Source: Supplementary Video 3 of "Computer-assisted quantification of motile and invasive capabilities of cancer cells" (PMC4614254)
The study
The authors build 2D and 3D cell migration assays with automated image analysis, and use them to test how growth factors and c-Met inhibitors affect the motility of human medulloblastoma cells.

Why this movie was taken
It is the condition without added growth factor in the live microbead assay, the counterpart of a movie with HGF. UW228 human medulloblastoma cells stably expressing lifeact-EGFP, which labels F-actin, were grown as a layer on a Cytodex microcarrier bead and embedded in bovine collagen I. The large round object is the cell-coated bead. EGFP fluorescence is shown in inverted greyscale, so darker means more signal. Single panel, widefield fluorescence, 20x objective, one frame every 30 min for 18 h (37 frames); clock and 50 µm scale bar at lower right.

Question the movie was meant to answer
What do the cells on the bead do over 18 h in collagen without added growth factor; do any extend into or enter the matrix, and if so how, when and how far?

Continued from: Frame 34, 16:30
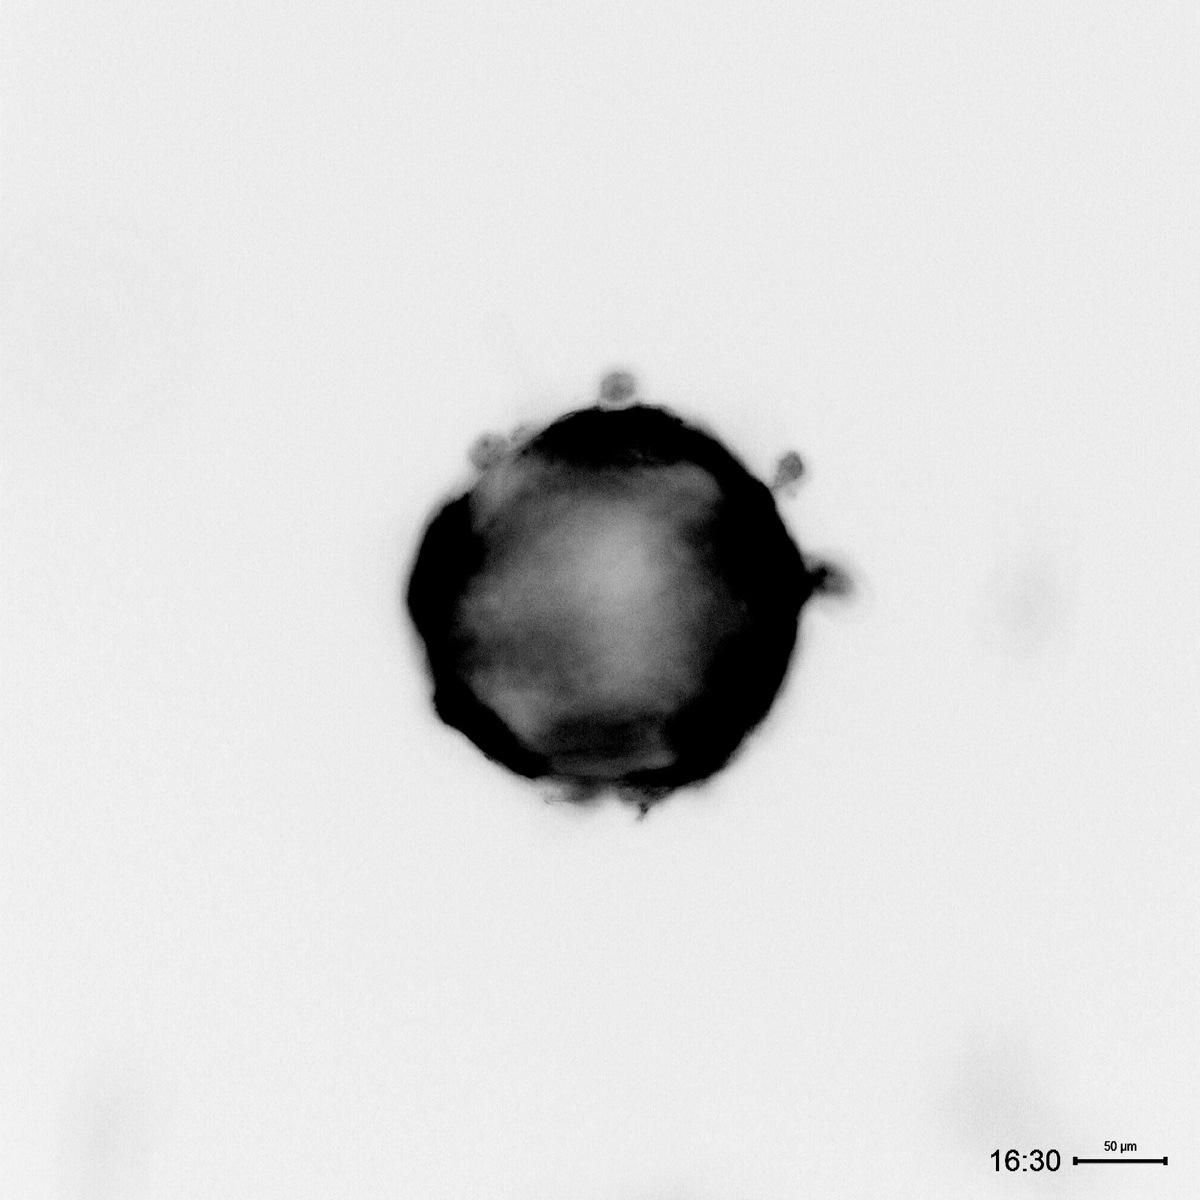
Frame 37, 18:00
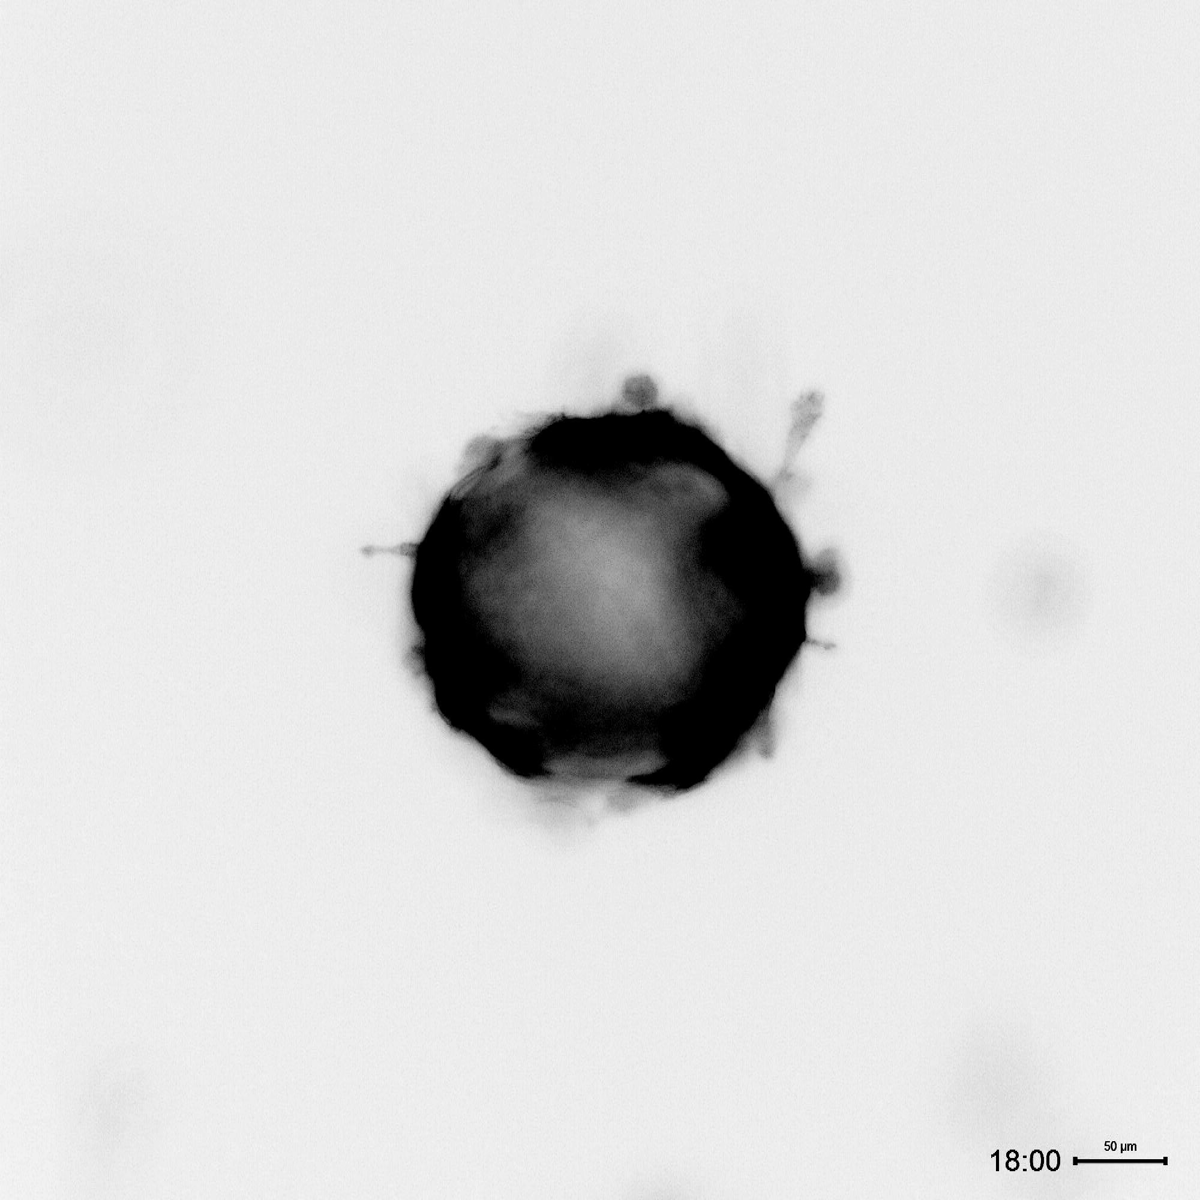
The medulloblastoma cells end the 18 h probing from more sites than before, and one makes the farthest sharply seen extension into the collagen. At the upper right, the stalked ball becomes a branched process about 45 µm long by 17:00, shortens to a spindle on a barely visible stalk at 17:30, then reaches about 55 µm by 18:00. Its broad outer end and narrow base suggest that cytoplasm is moving outward with the actin-rich tip, making this a candidate for early escape. However, a pale rod here reached a similar distance at 13:30 and was gone by 14:00, so distance alone does not show commitment, and no separated cell body is clear.

Out of focus, diffuse signal spreads outward from the top and upper right, reaching about 50–70 µm by 18:00. It probably comes from protrusions, or cells starting to leave, on parts of the bead above or below the focal plane, but blur hides which.

The right-hand club instead shortens into a lobed knob, so my suggestion of sustained advance does not hold. The top ball branches sideways at 17:00 and rounds again by 18:00, supporting repeated branching and blebbing. A spike on the left grows to about 28 µm within an hour, where a shorter one stood at 13:30–14:00, and a smaller one appears on the right.

Streaks of cells refill the thin upper-left cover. Without added HGF, the cells seen in focus protrude repeatedly, but most probably lack sustained adhesion or traction to leave the bead.

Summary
UW228 cells hold the bead, probably through integrins. To leave, they must extend actin-rich protrusions, grip collagen and pull their bodies after them. Here they achieve mainly the first step. At 00 they form a nearly continuous layer with one knobby cluster, which flattens by 01:30. From 02:00 hair-thin probes appear, and most are withdrawn within about an hour. From 06:00 branched processes form at a few recurring sites, alternating with rounded knobs, probably as actin-driven extension gives way to contraction or blebbing. The layer also rearranges: a lower-right window opens from 08:30, breaks through the rim at 12:00 and closes by 15:00, consistent with neighbours pulling apart and respreading. Probes then become longer and more numerous: a pale rod about 50 µm out at the upper right at 13:30, gone by 14:00; a blurred projection of about 55 µm at the upper left at 15:30, largely gone by 16:30; and about 55 µm at the upper right at 18:00. By then out-of-focus signal also spreads about 50–70 µm from the top and upper right. Most of the layer remains on the bead.

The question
Without added growth factor, the cells extend into collagen but do not clearly invade it. Short probes appear at 02:00, branched ones by 06:00, and the farthest sharply seen extension, about 55 µm, at 18:00. Most retract or round up. The upper-right process at 18:00, broad at its outer end and narrow at its base, could be an early escape, but a similar reach there at 13:30 was lost within 30 min and no separated cell body is clear. The top ball at 10:00, 12:30 and 18:00 makes no net advance. In the counterpart movie with HGF, separate elongated cells already lie in the collagen by about 08:00 and many surround the bead by 18:00, so the cells here mostly stop at probing. The movie answers partly: how and when cells probe is clear, but the late blurred signal could be cells leaving outside the focal plane, nuclei are unlabelled, and one bead per condition cannot size the effect of HGF.

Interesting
Protrusions recur at the same sites and switch between branched and rounded forms, as at the top margin from 06:00 to 18:00. This could be one cell alternating between Arp2/3-driven extension and contractile blebbing; many cancer cells are known to switch between such modes in 3D matrix (PMC6158345). The switching is clear, but its cause and the cell's identity are uncertain. Membrane and nuclear labels, faster confocal imaging, and Arp2/3 or ROCK inhibitors would test it.

Long probes are mostly late, after about 12 h. Cells may need time to remodel collagen, secrete proteases or build up their own signals. The trend is moderately secure for this bead, but the cause is a guess. Imaging fibres by reflection, blocking MMPs or c-Met, and repeating on many beads would help.

Gaps open and reseal within the layer (08:30–15:00), suggesting that tension competes with weak cell–cell or cell–bead adhesion. The opening is clear, but the mechanism is only probable. The top protrusion keeps its place on the margin, so the bead hardly turns within the image plane, but rolling out of that plane might contribute. Laser cutting, myosin inhibition and three-dimensional tracking would test this.

